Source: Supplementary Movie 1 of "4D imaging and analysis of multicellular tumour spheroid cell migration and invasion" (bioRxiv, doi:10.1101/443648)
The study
The authors grow spheroids of human U87-MG glioblastoma cells, film them live by lightsheet fluorescence microscopy, and build a workflow to track single cells in 3D over time, in control conditions and with two drugs (17AAG or cilengitide).

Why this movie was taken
It appears to be the untreated control. Cells stably express H2B-mRFP, which marks nuclei (shown in grey); cell bodies and the gel are not labelled. The spheroid was grown for 3 days by hanging drop, was about 300 µm wide at the start, and was embedded in 50% Matrigel. Single panel, 479 frames; stacks were taken every 3 min (z-step 1.66 µm), and the printed clock runs from 0 h to 23 h. Scale bar 100 µm. Unsure: the file is labelled movie 1, whose legend says it is rendered in Imaris, but the frames resemble a projection, as used for the drug movies; a cilengitide-treated spheroid cannot be fully excluded.

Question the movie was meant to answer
How do the positions of the cells, in the spheroid and relative to the surrounding gel, behave over about a day?

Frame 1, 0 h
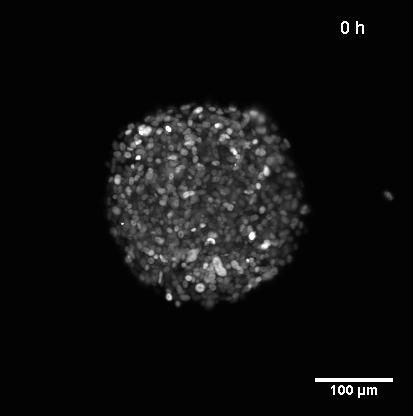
The system is a ball of several hundred or more human glioblastoma cells, held together by cell-cell adhesion and by matrix the cells deposit, and now embedded in Matrigel, a laminin- and collagen IV-rich gel. U87-MG cells are known from other work to grip such matrix through integrins, pull on it with actomyosin, and squeeze or digest a path outward. The nucleus, the cell's largest and stiffest part, limits passage through small pores. Cells at the rim touch gel, while those inside touch mainly neighbours, so the experiment asks whether individual cells stay, mix within the ball or leave it over a day. Only nuclei report here, through H2B-mRFP on chromatin, so protrusions and gel deformation must be inferred.

At 0 h the cells are still a compact, roughly round aggregate about 250 µm across, with nuclei packed up to a fairly sharp border and no invading strands. One nucleus lies about 100 µm away in the gel, probably a cell shed during embedding, since invasion has barely had time to begin. Nuclei vary in size and brightness: a few very large ones suggest polyploid cells, and small, intense ones could be condensed mitotic or dying chromatin, or simply higher H2B expression. The dimmer centre may reflect light scattering rather than necrosis.

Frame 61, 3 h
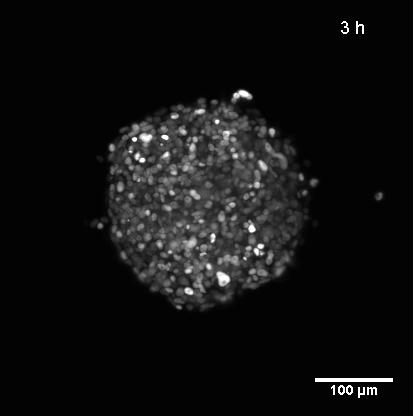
A few rim cells are beginning to leave the spheroid, while most of the population stays cohesive: scattered nuclei now sit beyond the border on opposite sides, yet the main mass is still about 250 µm wide. A bright nuclear cluster at the upper rim has moved outward by roughly 20-25 µm. Another rim cell emerged within the first hour or so, then made little further headway. This uneven progress fits cells gripping and pulling on Matrigel, probably through integrins and actomyosin, but passive extrusion is also possible.

Inside, the cells shift locally rather than streaming outward together. A very large nucleus near the lower margin changes from elongated to teardrop-shaped to compact, suggesting squeezing between neighbours, though rotation could contribute. Some small, intense nuclei persist for 3 h, making ordinary mitosis unlikely for them. The isolated cell is about 12 µm closer to the spheroid, either by migrating or because the spheroid is pulling the gel inward.

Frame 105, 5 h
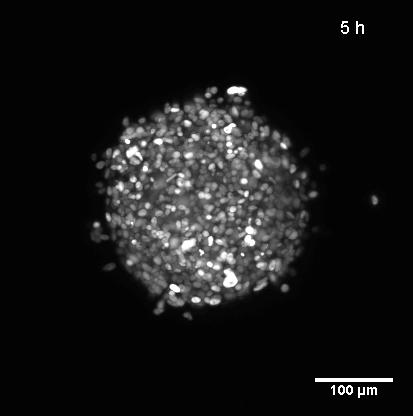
Invasion is now spreading around the rim: more surface cells detach into the gel as singles or short groups, most clearly during the second half of this interval. Nuclei come out near the lower margin, and others now sit beyond the border on both flanks and at the top. Many are only about 10-20 µm out and the main mass remains about 250 µm wide, so the spheroid is releasing individual cells rather than swelling. Rim cells have probably had time to build integrin adhesions and pull on the gel, perhaps loosening cell-cell contacts. Near the upper bright cluster, which advances only slightly, further nuclei emerge, possibly along matrix it has already deformed.

Inside, the very large nucleus keeps changing outline while staying in place, suggesting jostling by neighbours, though overlap in depth could contribute. The isolated cell comes another 6 µm or so closer; migration and gel contraction remain unresolved. The general brightening fluctuates across all nuclei together, so it does not indicate increased H2B expression.

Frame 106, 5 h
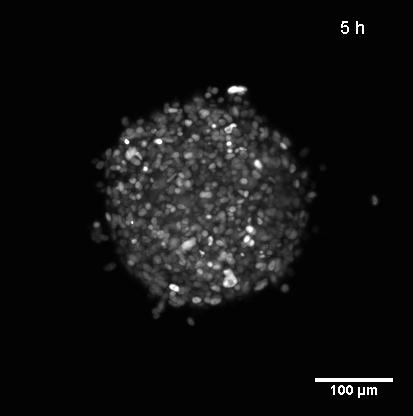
Within a single three-minute step, one detached cell moves while the rest of the spheroid stays put. The cell below the lower margin goes about 8 µm further into the gel, after about 4 µm in the step before, so it is in a short, fast advance. A cell that grips ahead and contracts could move its nucleus this quickly, but the cell body is not labelled. Near it, a short file of nuclei pushes out by roughly 5 µm and still joins the rim, as if followers use space opened by cells ahead, whether by pulling or digesting matrix; neither is visible here.

The upper bright cluster, the isolated cell and most other emerged cells barely move, and the main mass keeps its width. Over three minutes this stillness says little about whether they are pausing. It does show that the whole sample did not shift, so the advance belongs to the cell itself.

All nuclei dim together, which is not H2B loss. With less saturation, the very large nucleus shows a lobe and a darker centre, so it may be lobed or several overlapping nuclei, making the earlier squeezing interpretation less secure.

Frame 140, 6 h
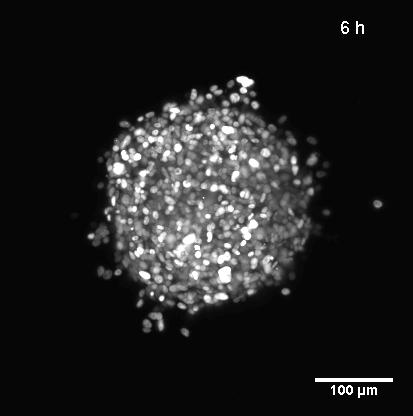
Invasion now comes increasingly from small groups as well as single cells, and it comes in waves. Below the lower margin, the short file breaks away from the rim as two or three nuclei by about 6 h. Some half an hour later, three or four more nuclei leave the same stretch of rim and catch up, so that a cluster of four or five stands clear, its front about 18 µm further out. A gap separates it from the rim, although unlabelled cell bodies may still bridge it. The single cell beside it advances about 15 µm, and so does the upper bright cluster, with separate nuclei trailing behind it. Such grouping fits followers using matrix loosened by leaders, but cells exiting from the same weak spot would look similar.

More nuclei stand clear of the right flank, though general brightening, which the isolated cell shares, exaggerates their number. The main mass keeps its width. Inside, a large bright nucleus or cluster shifts roughly 25 µm to the left rim, so some inner cells are mobile too.

The isolated cell has drifted about 4 µm away, so steady inward gel contraction cannot explain its whole path; it is probably migrating.

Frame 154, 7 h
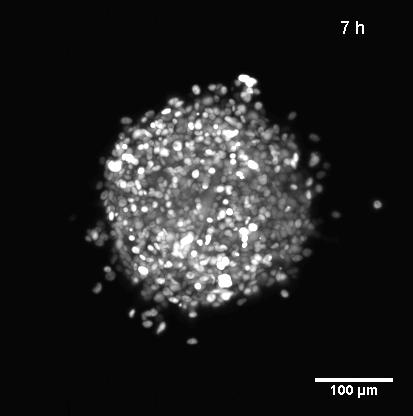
Invasion is now advancing on several sides of the spheroid, still as separate cells. The single cell below the lower margin gains about 15 µm in under an hour, and a rim cell nearby has probably left to join the outer side of the small cluster. One cell of the pair at the lower left parts from its neighbour and moves roughly 20 µm, while others on the right and upper right advance about 12 µm. The stationary isolated cell rules out drift of the whole sample.

The lower cluster barely advances, but its nuclei rearrange and some elongate, as would fit cells squeezing through gel while trading neighbours; rotation could also change their outlines. The upper bright cluster changes shape but hardly advances. Leadership therefore shifts between cells, probably as grip and local matrix resistance vary.

The main mass keeps roughly its width. Inside, the very large nucleus or group shifts about 7 µm toward the lower margin, so inner cells keep rearranging too.

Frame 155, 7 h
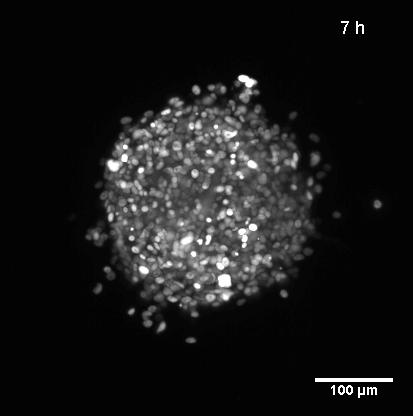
The spheroid barely changes because only three minutes pass: the main mass keeps its width, no new cell clearly leaves the rim, and the upper bright cluster and isolated cell stay put. The single cell below the lower margin shifts by about 2 µm. That is no slowdown, since 2 µm in three minutes is as fast as its earlier advance. Nuclei in the small cluster beside it change spacing by a few micrometres without gaining ground, probably as cells adjust their grip on the gel and each other.

Nuclei dim across the spheroid and gel alike, so this is not H2B loss, and with less saturation some bright masses separate into individual nuclei. Several nuclei now show darker interiors, probably nucleoli, which contain little H2B, whereas some small round ones stay uniformly intense, consistent with condensed chromatin or strong expression. Part of the earlier "clusters" was therefore merged brightness, not cells gathering. The very large nucleus or group remains a compact block, so its ploidy is unresolved.

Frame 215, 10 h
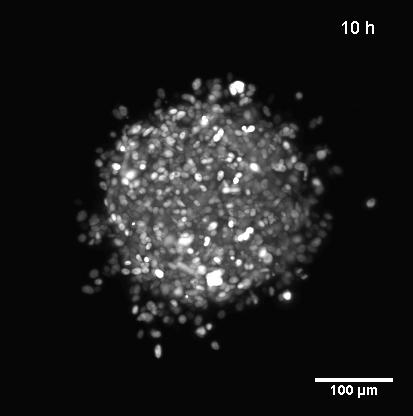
Invasion has broadened from a few leaders to a loose fringe of cells around much of the spheroid, densest below the lower margin, where the small cluster is now a fan of a dozen or more nuclei. The followers may be using gel the leaders have opened, or this patch of rim may simply hold looser cells. One elongated cell takes over the lead here, moving about 30 µm outward with its nucleus aligned to its path: it advances early, pauses for over an hour, then advances again. The earlier leader travels as far, but mostly sideways along the spheroid, so invasion is not purely radial.

Progress is also reversible. The upper bright cluster slips roughly 15 µm sideways and inward, mainly late, perhaps through lost grip or pull from neighbours. The isolated cell sits still, then moves about 9 µm closer near the end. Some interior nuclei barely shift, so whole-sample drift cannot explain these moves.

The core keeps nearly its width, though its border is more ragged. The shared brightening and dimming does not indicate changing H2B levels.

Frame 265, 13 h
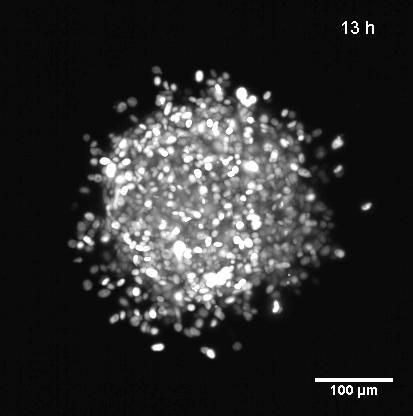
Invasion shifts from pushing the front forward to filling in the fringe behind it. Below the lower margin, the lead cell stops about where it was and its nucleus swings from radial to tangential by about 12 h, as if the cell were turning against resistant gel; a rotating, unmoving nucleus would look similar. A nearby cell gains roughly 30 µm, reaches that limit beside the cell that led earlier, then also stalls.

Elsewhere, advance continues: a right-flank cell moves about 25 µm outward, mostly late, and a small file emerges at the upper left. At the lower right, a compact nucleus elongates and shifts about 13 µm around 11 h, then halts, consistent with a brief contractile burst. The isolated cell creeps only about 4 µm inward, mostly in the first hour, its nucleus elongating toward the spheroid.

The upper bright cluster retreats further, then partly recovers. Inside, a large bright nucleus or group travels about 20-25 µm to the left rim, while the very large block stretches into several lobes, favouring multiple or lobed nuclei. The late brightening is shared.

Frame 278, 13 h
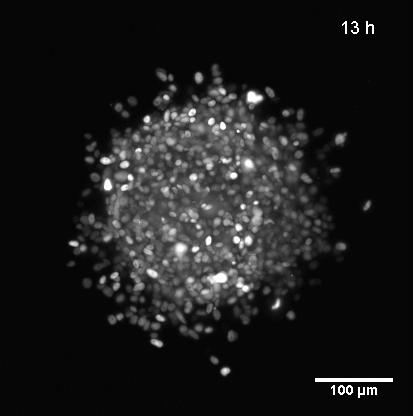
Single fringe cells now break away and change course while the rest of the population mostly holds. Below the lower margin, the stalled lead pair separates: both nuclei stay nearly in place for about half an hour, then the brighter one moves roughly 20 µm further into the gel within about ten minutes, leaving its dimmer partner behind. So quick a jump suggests stored tension releasing as the nucleus clears a tight spot. Division is less likely, since two unequal nuclei were already visible. It also shows that the earlier halt was not a lasting barrier. A dim nucleus nearby returns about 14 µm toward the spheroid.

Others move along the surface: the large bright nucleus at the left rim slides about 20 µm, and the upper bright cluster shifts sideways and closes up. At the lower right, one nucleus bends into a crescent, consistent with squeezing around an obstacle.

The isolated cell turns without travelling. As all nuclei dim together, the very large block looks compact again, so its earlier lobes were partly saturation and neighbours.

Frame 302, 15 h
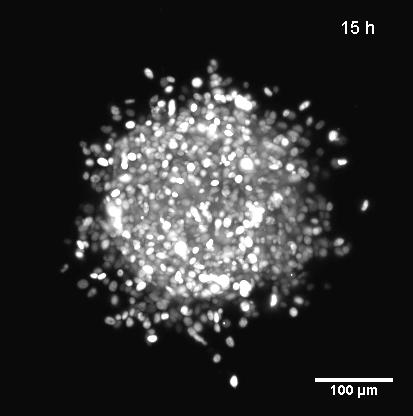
Short bursts of movement separated by long halts now dominate, in the gel and along the spheroid surface alike. The lead cell below the lower margin jumps about 15-18 µm outward in the first ten to fifteen minutes, then stalls for nearly an hour, while its former partner hardly moves. The bright nucleus at the left rim slides about 27 µm in the same early window and also stops. Because the isolated cell holds its place, sample drift cannot explain both. Such bursts fit cycles of adhesion, contraction and rear release, with halts while cells rebuild grip or meet resistance.

Behind the leader, one nucleus looks drawn out along the outward path, probably squeezing through a narrow space, though aligned nuclei could mimic it. The lower-right crescent straightens, so that bend was reversible. An upper-left cell moves roughly 15-20 µm outward late, while the upper bright cluster slips about 16 µm along the rim.

The core keeps its width; the strong final brightening is shared and merges neighbouring nuclei.

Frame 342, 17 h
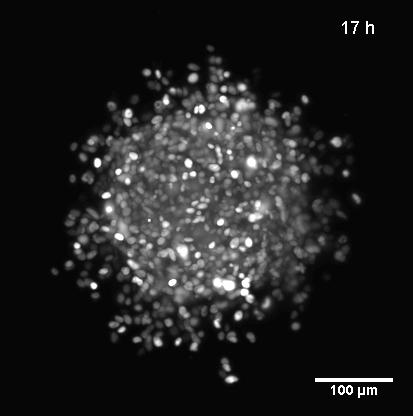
Fringe cells keep migrating, but the leading position is not held: followers catch up while the leader backtracks. Below the lower margin, the lead cell drifts sideways and toward the spheroid by nearly 20 µm over more than an hour, then recovers much of that distance in the last 20 minutes. Others close in behind it, forming a short file of three or four nuclei. The followers probably share its loosened track, and tension between the cells may have pulled it back, though loss of grip would look similar.

At the top, a file's tip cell extends about 18 µm in two steps separated by a long pause. Lower-right and left-flank cells also advance about 13-18 µm, and the left fringe fills in. The isolated cell moves steadily about 14 µm inward, while the large interior nuclei barely shift.

As all nuclei dim together, the left-rim mass resolves into one compact nucleus beside a diffuse patch, so the earlier "nucleus" sliding there was probably several overlapping cells. The core keeps its width.

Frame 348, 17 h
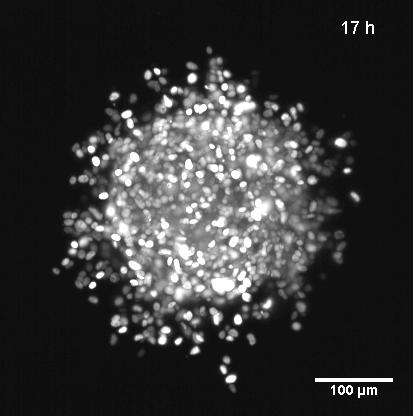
The front below the lower margin changes order again: a dim follower passes the lead cell, which hardly moves itself. The follower slides up beside the leader while nuclei are at their dimmest, so it was not simply revealed by the later brightening. It then comes to lie about 14 µm beyond the leader within about six minutes and stays there. The cell probably slips quickly through gel the leader has already loosened; passing above or below the leader, or a swap with a cell rising from another depth, would look similar. The two nuclei behind spread apart along the file, as cells taking turns to move might.

Elsewhere movement is small and mixed in direction: an upper-left fringe cell moves roughly 12 µm outward, while one at the upper right slips about as far back toward the spheroid. The opposing directions argue against drift or uniform gel contraction.

The core keeps its width. The very large block was two distinct bodies before the shared brightening fused them, supporting adjacent nuclei or cells rather than one giant nucleus.

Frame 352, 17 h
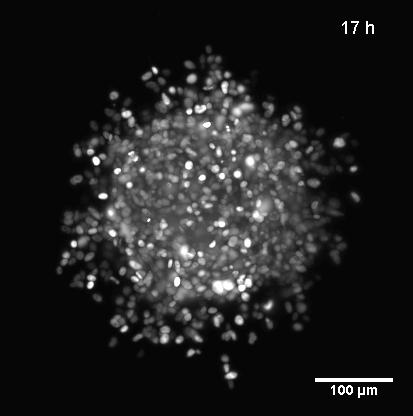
The invading front pauses over these dozen or so minutes, and the clearer change is inside the spheroid, where one cell probably enters mitosis. Near the left side, a smooth nucleus develops a dark centre and its chromatin then gathers into a few dense lumps within about six minutes. H2B marks packed chromatin, so this fits chromosomes condensing and moving around the forming spindle as the nuclear envelope breaks down. A dying, fragmenting nucleus could look similar at this stage, and without daughters I cannot exclude it. The change starts before most of the dimming shared by all nuclei, so lost saturation is not the whole explanation.

A tiny intense point nearby is not a new event. It has sat in almost the same place since the start of the movie and only stands out again as its neighbours dim. It is probably condensed debris from a cell that died earlier, or a trapped particle.

In the gel, the file below the lower margin shortens slightly as its two outer nuclei retreat 4-5 µm, consistent with tension or lost grip. A right-flank cell moves about 8 µm outward, while the isolated cell and core width hold. The very large block again resolves into two bodies, supporting adjacent nuclei.

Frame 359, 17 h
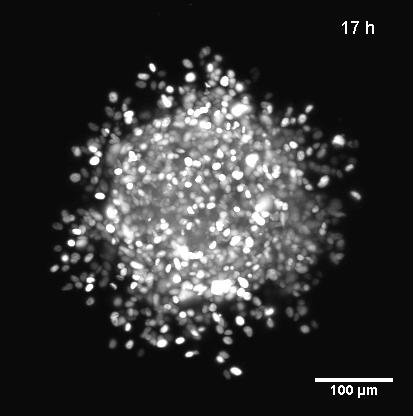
The front reorganises without advancing: the file below the lower margin folds into two pairs, as its outermost dim nucleus probably drops back about 14 µm and an inner one comes about 12 µm closer to the rim. The bright leader shifts only some 8 µm, mostly sideways. These shifts build up a micrometre or two at a time over about a quarter of an hour, as cells that pull on their neighbours or lose grip would move. Cells elsewhere still move outward, by about 9 µm at the lower right, 6 µm at the left fringe, and perhaps 15 µm at the upper right, while the core keeps its width.

Near the left side of the spheroid, the nucleus whose chromatin had broken into lumps now holds it in one dense, compact bar. Fragments of a dying nucleus would more likely scatter, so chromosomes gathering on a metaphase plate is now the better reading, although no daughters have appeared.

The tiny intense point nearby stays unchanged, as expected of old debris. The shared brightening is not H2B change.

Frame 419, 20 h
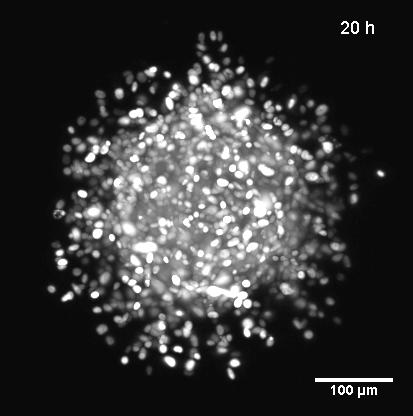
The spheroid now spreads as a broad fringe rather than behind one leader. Below the lower margin, a bright follower advances about 25 µm fairly steadily until about 19 h, then stalls, while the old leader backtracks roughly 10 µm; neighbours draw nearly level, perhaps through gel already loosened there. On the right flank, one cell gains about 30 µm after 19 h, over half of it in the last half hour. It becomes the outermost cell on that side, past the isolated cell just below it, which stays put now that the fringe has reached it. The top file extends about 20 µm, ending in three tip nuclei, two close and parallel.

Inside, one cell divides. Near the left side, the bar of condensed chromatin splits at about 18.2 h into two bodies that move apart within minutes, as sister chromosomes do in anaphase. From the first opening of its nucleus this took about 50 minutes. The very large block draws out along the lower margin into two joined bodies, which supports several neighbouring cells. A bright mass probably shifts about 50 µm toward the left rim, though overlapping nuclei could mimic this.

At the left fringe, a smooth nucleus opens into a ring at about 20 h and then into a ring of specks. This could be another mitosis or the fragmenting chromatin of a dying cell.

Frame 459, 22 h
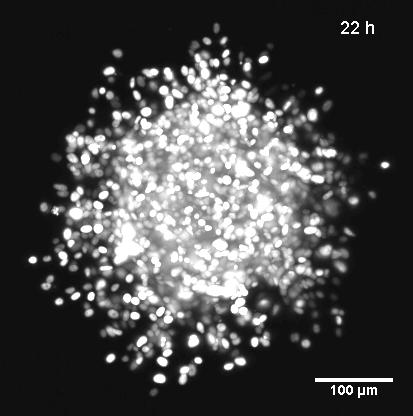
Invasion keeps extending the fringe on nearly every side, with individual cells moving at very different rhythms. A bright left-flank cell travels roughly 35 µm outward fairly persistently and slows only at the end. Below the lower margin, the stalled bright follower gains about 22 µm within 20 minutes, then halts for more than an hour, with a dim nucleus appearing just beyond it. The neighbouring pair turns side by side without advancing. Grip and gel resistance probably vary locally.

The outermost right-flank cell slips about 6 µm back, then moves some 14 µm outward, while the isolated cell next to it stays within a few micrometres. The top tip also shifts outward, but the lower cells do not, so neither uniform gel expansion nor drift explains these moves.

Inside, a bright body moves about 20 µm to meet another near the left rim before the strongest shared brightening. They may be joining, or merely overlapping in depth.

At the upper right, a large nucleus condenses at about 21.2 h into a clean ring of chromatin, holds it for an hour, then opens into several dense masses. That fits a large cell in mitosis, its chromosomes ringed around the spindle, and perhaps separating into more than two groups. The left-fringe specks persist for about three hours, far longer than the division seen earlier, so a stalled mitosis and a dying cell both remain possible.

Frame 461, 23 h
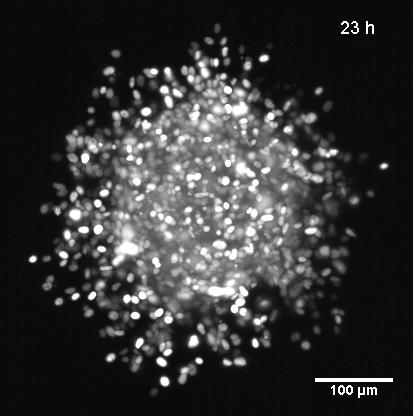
The invading fringe mostly holds its ground, as expected over only about six minutes: the top tip, the left-flank leader, the isolated cell and most right-flank cells shift by about 0-3 µm. So short a stretch cannot show whether they are pausing. The bright follower below the lower margin is the main exception. It slides about 7 µm, mostly along the front, in two similar steps, and its elongated nucleus rounds up, probably as squeezing relaxes, though rotation would look similar. An upper-right nucleus slips about 5 µm and now merges with a neighbour's outline.

As all nuclei dim together, the left-rim mass resolves into a compact body beside a diffuse patch and an elongated nucleus, so the joining I suggested was probably overlap. A thin nucleus in the core stays drawn out throughout, suggesting crowding. The left-fringe specks draw closer together, which fits chromosomes gathering late on a spindle or the debris of a dying cell shrinking.

At 23 h a dense core lies inside a fringe about 400-470 µm across: many cells have invaded individually, intermittently and sometimes reversibly.

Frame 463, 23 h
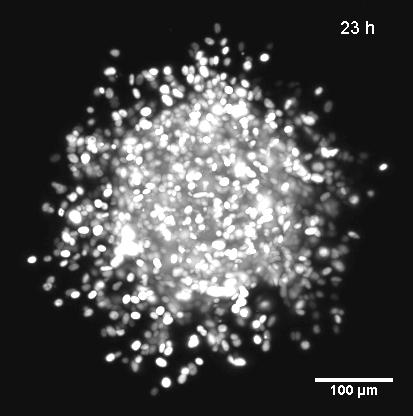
The spheroid holds its overall form over these six minutes: the core keeps its width, and the top tip, the left-flank leader and the isolated cell shift by only about 0-2 µm. Within the fringe, cells make small local adjustments. Below the lower margin, one nucleus closes about 6-8 µm on its neighbour until their outlines merge, probably following loosened gel, though overlap in depth is possible. Nearby nuclei shift about 5 µm in differing directions, which argues against drift.

At the left fringe, the scattered specks pull together into one small, dense body as it moves about 5 µm inward beside an intact neighbour. After about three hours of scatter, this fits chromosomes finally gathering on a delayed spindle, although the collapse of a dying nucleus would look similar.

The closing pair and the left-fringe body shift mainly in the second step, together with a strong brightening shared by all nuclei. Most cells move no further than usual in that step, so the two shifts are local events rather than a jump of the whole population. The left-rim mass fuses through saturation, not joining, while the thin core nucleus stays drawn out.

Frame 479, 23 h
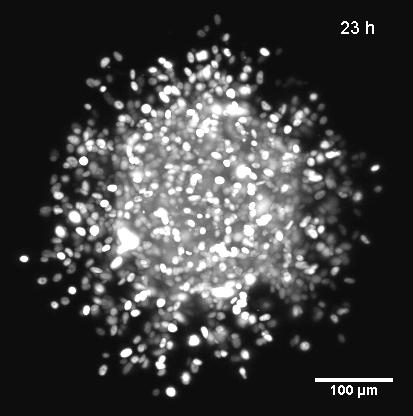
The spheroid ends the day still invading, with fringe cells moving in opposing directions while the core keeps its width. The left-flank leader and the lowest fringe cell advance about 11-14 µm. The outermost right-flank cell meanwhile slips about 11 µm back toward the spheroid, and the isolated cell beside it moves about 4 µm outward, so neither drift nor uniform gel movement explains these paths. The top tip cell moves about 20 µm outward in smooth steps over some 12 minutes, holds, then falls back roughly 8 µm, as if it lost grip or was pulled by cells behind it.

Inside the lower-left part of the spheroid, a small dense clump of chromatin splits midway into two short parallel bars, which lie about 9 µm apart within a quarter of an hour. This fits sister chromosomes separating in anaphase, although daughter nuclei have not yet formed. At the upper right, the large nucleus that had formed a ring now parts into a round mass and a crescent, so it too is probably dividing, perhaps unequally. The compact body at the left fringe neither splits nor scatters.

As all nuclei dim together, an elongated nucleus separates from the left-rim mass, again supporting overlap rather than joining.

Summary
U87-MG glioblastoma cells cohere as a ball in Matrigel, and cells at its surface leave into the gel. At 0 h the spheroid was compact, about 250 µm wide, with a sharp border and one isolated cell outside. A few rim cells emerged by 3 h, and singles and small groups by 5-7 h. By 10-15 h they formed a fringe around most of the spheroid, and by 23 h this fringe was about 400-470 µm across, around a dense core whose width changed little. Individual cells advanced, paused, turned and sometimes retreated, and the leader below the lower margin was repeatedly replaced. Some moves were quick, up to about 20 µm in roughly ten minutes; cell displacements show no sign of missing time, so these bursts are real, though their cause is not shown. Inner cells shifted locally. At least one divided (about 18.2 h), and another probably did near 23.5 h. Integrin grip, actomyosin contraction and matrix digestion, known from other work, probably drive the exit, but only H2B-mRFP nuclei are visible here. An αV-integrin ligand cut U87-MG invasion through Matrigel-coated filters [PMC10571957], yet the cilengitide-treated spheroid filmed in the same study also grew a broad fringe, so which integrins matter here is open. Shared brightening and dimming is not H2B change.

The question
The movie answers it partly. Cells redistribute outward: nuclei lie within a sharp border at 0 h, a few stand clear at 7 h, many surround the core at 15-17 h, and the fringe is broad on all sides at 23 h. Opposing movements of neighbouring fringe cells, and of the isolated cell until about 17 h, show that uniform swelling or drift cannot explain this. Paths are mostly, but not purely, radial. The movie does not show where most invaders started, how much the core mixes, or how the gel deforms: nuclei overlap in depth, saturate and crowd, and the gel is unlabelled. The two drug movies are different spheroids, so this one is most likely the control: like it, the cilengitide spheroid spreads widely, while the 17AAG spheroid stays compact with few cells leaving. One spheroid per condition cannot show how variable control behaviour is.

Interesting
1. The isolated cell moved net inward, roughly 40 µm by 17 h, with pauses and reversals, while rim cells moved out. It then stayed within about 5 µm as the fringe grew out to meet and pass it. It may sense spheroid signals or gel tension, or wander by chance. Movement: confident; cause: low confidence. Seed many single cells at known distances, with beads marking gel displacement.

2. Below the lower margin, followers overtook stalled or retreating leaders between 15 and 22 h. Leadership may pass between cells as grip and loosened tracks change. Moderate confidence, because identities can be confused. Use mosaic nuclear labels, a membrane marker and labelled matrix, and inhibit matrix metalloproteinases.

3. Cells divided during invasion, and not all mitoses looked normal. One inner cell went from an opening nucleus to separating chromosomes in about 50 minutes. A large nucleus at the upper right held a chromatin ring for an hour before opening into several masses, and a left-fringe nucleus stayed as scattered specks for about three hours before becoming compact. Large, perhaps polyploid cells may stall or divide unevenly, or imaging light may slow them; the left-fringe cell may instead be dying. High confidence for the first division, moderate for the ring, low for the specks. Label spindles and add a caspase reporter, and compare light doses.

